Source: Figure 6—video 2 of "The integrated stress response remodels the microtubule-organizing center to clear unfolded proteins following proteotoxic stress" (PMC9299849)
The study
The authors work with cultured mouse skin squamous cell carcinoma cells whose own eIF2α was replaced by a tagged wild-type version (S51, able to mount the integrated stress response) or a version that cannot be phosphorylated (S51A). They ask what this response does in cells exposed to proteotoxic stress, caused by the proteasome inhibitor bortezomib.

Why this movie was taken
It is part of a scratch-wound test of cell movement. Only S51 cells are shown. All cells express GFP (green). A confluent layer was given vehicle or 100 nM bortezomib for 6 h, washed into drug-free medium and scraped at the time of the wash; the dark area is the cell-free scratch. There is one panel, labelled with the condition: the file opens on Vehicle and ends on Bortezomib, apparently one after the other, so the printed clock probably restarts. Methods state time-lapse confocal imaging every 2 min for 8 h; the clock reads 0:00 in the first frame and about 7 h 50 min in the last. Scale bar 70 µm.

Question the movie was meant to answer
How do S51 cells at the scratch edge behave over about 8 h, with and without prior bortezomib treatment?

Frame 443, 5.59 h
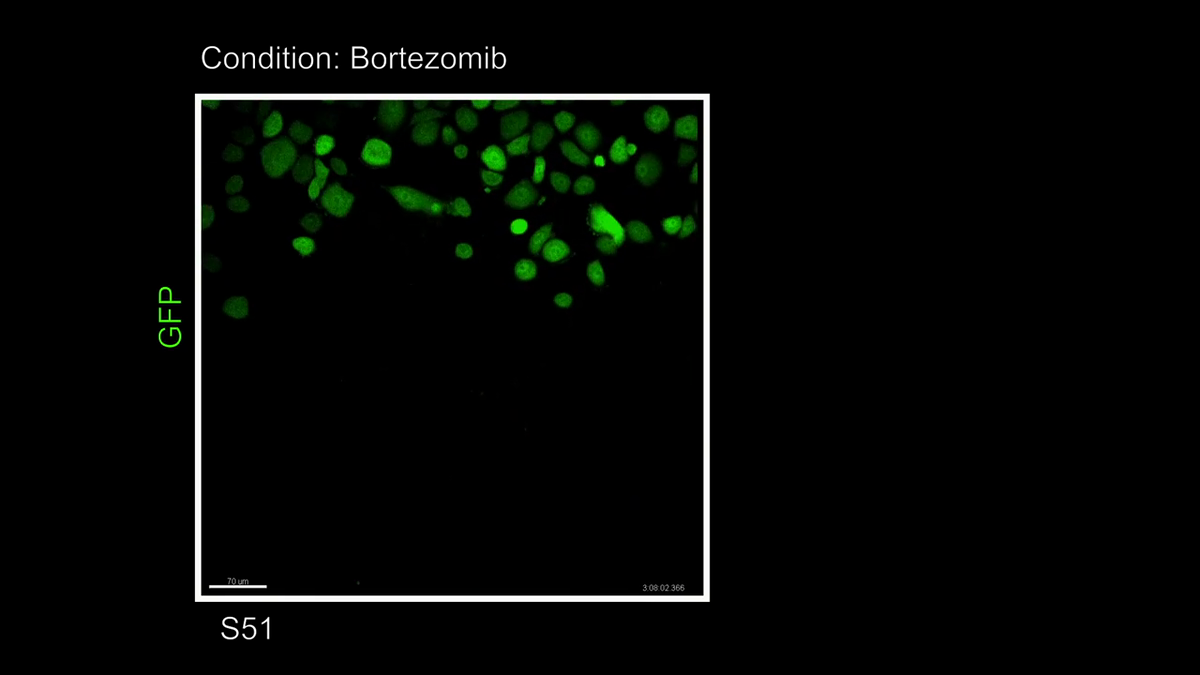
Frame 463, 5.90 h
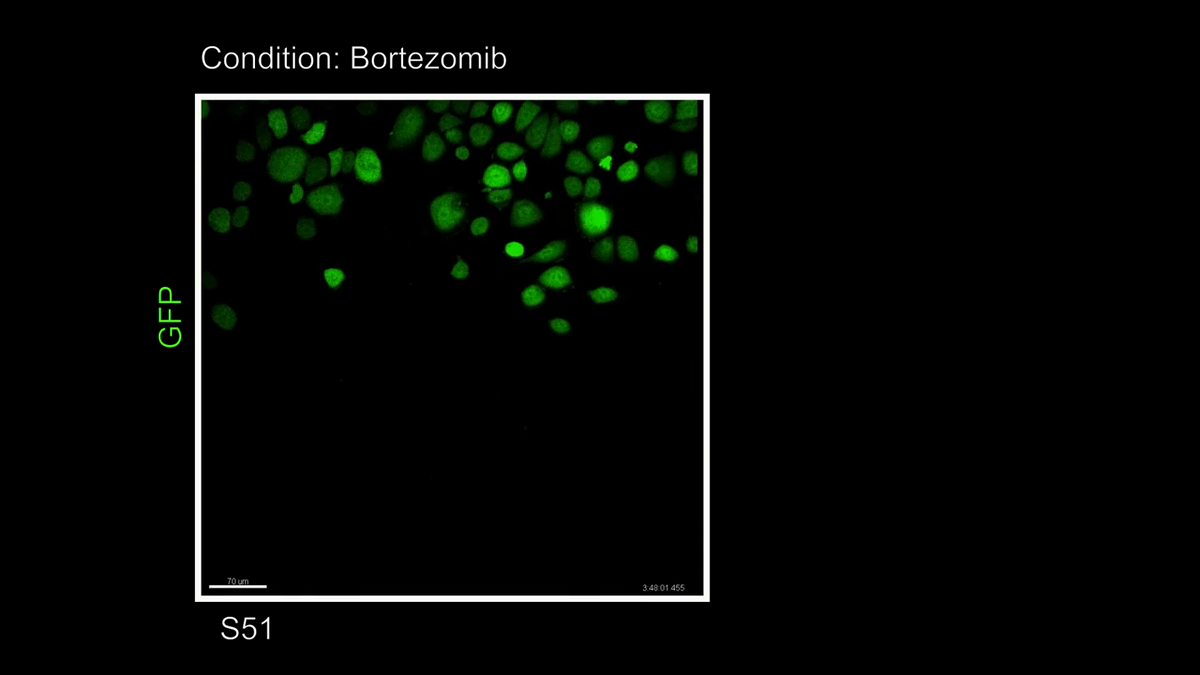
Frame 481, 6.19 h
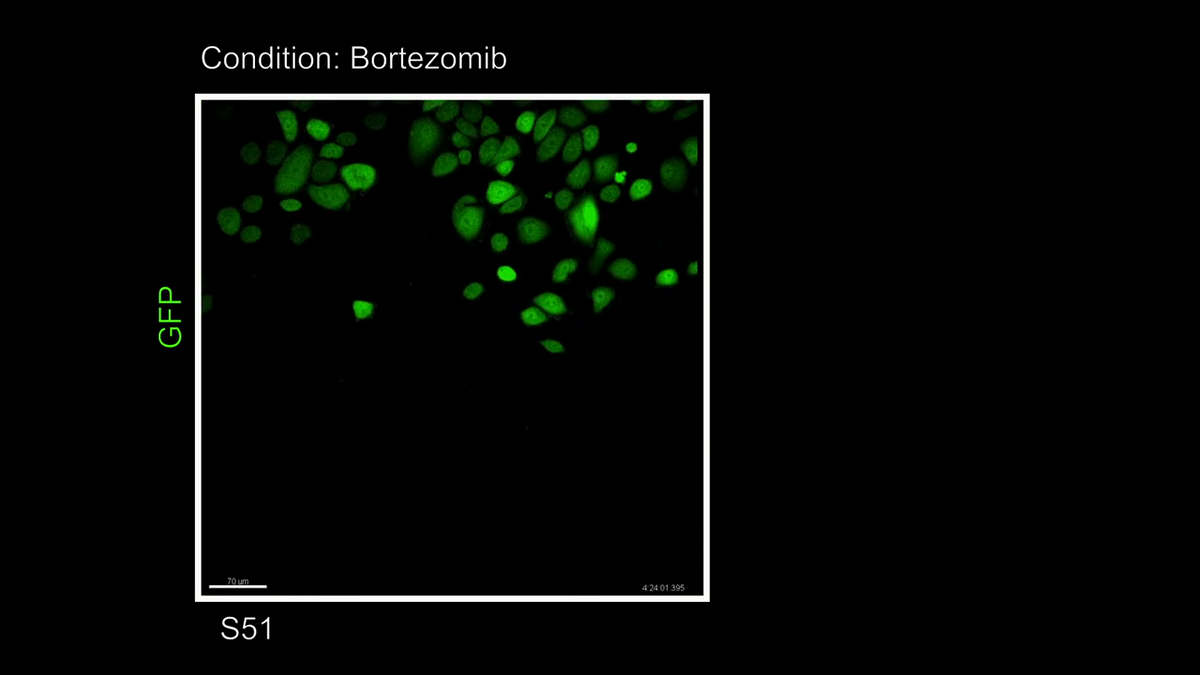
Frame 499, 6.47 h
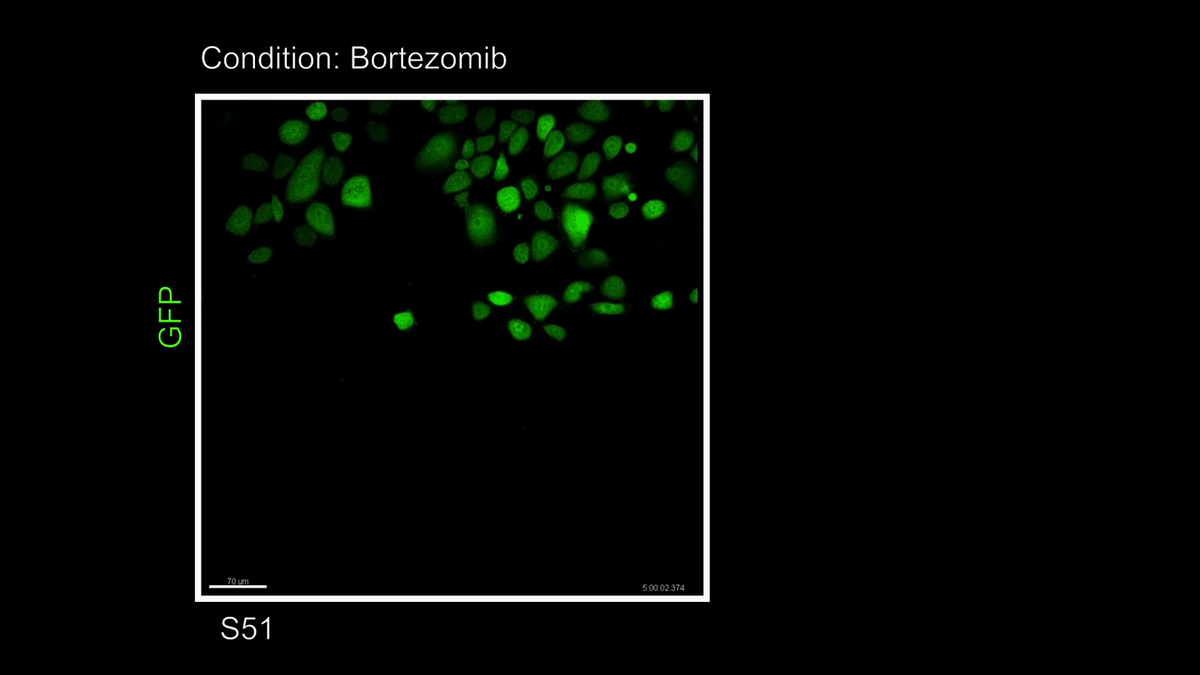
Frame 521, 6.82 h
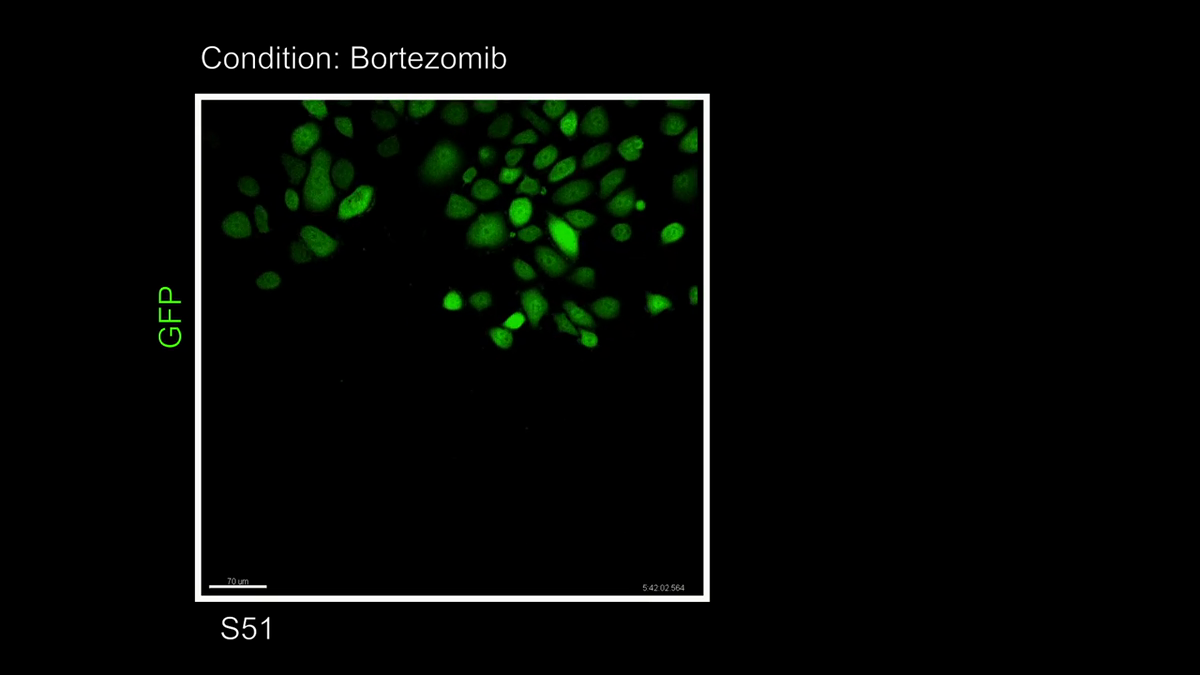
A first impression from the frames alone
Separate invading cells turn or stall at a similar depth, as if at an invisible boundary parallel to the scratch. Seen: the first lone leader on the lagging flank, the tip of the main cluster and the bright solitary cell each stop gaining depth, then reverse or turn along the scratch. They do so at different clock times (about 3.5-5 h) but all roughly 120-140 µm beyond their local starting margin (my estimate from contact sheets). A later lone cell also slows near this depth, and the main front stays close to it for about 3 h, with only a small late gain. Vehicle escapees go much farther. Inference: a shared depth reached at different times fits a spatial cue (scrape-altered or missing matrix, a secreted gradient, a limit on distance from neighbours) better than the fading of a cell-intrinsic motor. The notes treat this as loss of polarity in individual cells and do not raise a common depth. One field only, so coincidence is possible.

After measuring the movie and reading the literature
Stressed invading cells keep moving but turn sideways
In one filmed scratch, 8 of 13 drug-recovering cancer cells that got 110 µm into the gap then made almost no further headway, mostly moving sideways at similar speed, against 1 of 13 untreated cells; a shared boundary was not shown.

A shared invisible boundary is not shown. Nine free-space turns by treated cells spread over 84-157 µm and 3.7-6.7 h, with the same relative scatter in depth as in time. The left flank alone shows no depth slope. The loss of inward velocity is gradual: it is already present after 60 µm in 20 of 20 cells. Moving the reference margin shifts one key cell by more than 20 µm. No second field of treated S51 cells exists to test a repeat.

The events the first reader named are nevertheless real. A lone leader stops at 3.7 h, the cluster tip at 4.4 h and a bright solitary cell at 4.9 h, about 130-155 µm beyond the margin. Static specks rule out drift.

What survives is a change of direction. Of 13 treated cells that reached 110 µm, 8 then made no more than 10 µm/h of inward progress; of 13 vehicle cells, 1 did. Within the same cells, inward velocity fell from 43 to 2.5 µm/h in 10 of 10 treated cells, while mean speed stayed at 51-54 µm/h and sideways motion doubled; 3 of the 10 did slow. Vehicle cells chosen the same way kept their inward velocity on average. So these cells were, on average, still motile when they stopped going deeper.

Is it depth or time? Depth keeps its effect after allowing for time, and no single cell drives it; resampling of time-matched velocities overshoots the observed depth. Against that, the effect sits mainly in one coupled cluster, and shallow cells also dip at 5-7 h. I favour loss of guidance with depth only modestly.

The cause is untested. Vehicle cells crossed an equally scraped surface, each in a separate dish, so scraping alone is an unlikely barrier. No edge or pull towards neighbours was seen, but matrix is invisible here. The adhesion changes and rounding the authors describe during recovery are a plausible, inferred cause.

The paper reports only closure and before-and-after stills. The nearest work I opened shows that altered tubulin changes scratch directionality; in what I read it does not treat depth or proteotoxic stress. With one dish per condition and three or four independent places, this is a lead for tracking in many fields, with matrix staining and delayed release.

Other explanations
1. Simple fading of the motor: about 0.05 as the whole story. Speed kept on average, 51 to 54 µm/h; 3 of 10 cells did slow.

2. Time-locked loss of direction at about 5-7 h, with the rounding: about 0.22. For: shallow front cells (<90 µm) dip from 41 µm/h at 3-4 h to 20 and 8 at 5-7 h, then 40 (few cells); turn-time scatter equals depth scatter; gradual fall from 60 µm. Against: at 6.5-8 h shallow cells advance at 30 µm/h while deep ones average -5; time term not significant beside depth.

3. Collective coupling or coincidence in one cluster: about 0.18. For: the depth slope is confined to the right-hand cluster. Against: lone cells 61, 54 and 75 also stop or turn; deep cells show no net heading to neighbours (mean cosine -0.07) and a larger gap goes with faster inward motion.

4. Scrape-altered matrix or another physical edge: about 0.07. Against: 12 of 13 vehicle cells continue past 110 µm on a dish scraped the same way; no line in the averaged background, though GFP cannot show matrix; turn depths scatter. A dish-specific edge, or one only treated cells respect, is not excluded.

5. Diffusible gradient: about 0.02, untested.

6. Artefact: about 0.01. Drift excluded; events visible by eye. Selecting the moment of crossing inflates the before value, but vehicle selected the same way shows no such drop.

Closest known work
Nearest opened: PMC9315229 (passages read). Altering tubulin detyrosination in MDCK cells changes scratch directionality and focal-adhesion orientation. Same: direction of scratch migration changes with the cytoskeleton. Differs: no proteotoxic stress and, in the passages read, no dependence on depth. Left as new: a loss of inward direction with depth in stress-recovering cells, in one field.

PMC9299849 (source, opened): same cells and movie; closure only.

PMC6110746 (passages read): leader spacing of about 143-166 µm in epithelial sheets, tied to force correlation. Similar length, but along the margin of cohesive sheets and not a stopping depth.

PMC3341393 (passages read): deposited laminin-332 matrix suppresses keratinocyte migration relative to purified laminin-332. Bears on the matrix rival only.

PMC12731330 (passages read): review noting scratching may damage or remove matrix.

PMC7723264 and PMC4109844: search results only, not opened.

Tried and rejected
Drift and splice: rejected. Tight common line: not supported. Neighbour attraction or tether: no directional evidence. Visible substrate edge: none seen. Travelled-distance counter: own advance and path length vary slightly more (CV 0.24) than depth (0.19); not decisive at n = 8. Positive control: the same tracking finds vehicle cells that go up to 210 µm further after 110 µm. Margin choice moves cell 54 from 157 to 134 µm. Resampling treats half-hour steps and cells as independent, so its p is optimistic. Correction to my first draft: median further gain in bortezomib is 19 µm, not 18, and the null range starts at 159 µm, not 160. Searches on finite migration range, signalling range and proteasome inhibitors found no match in titles and openings.

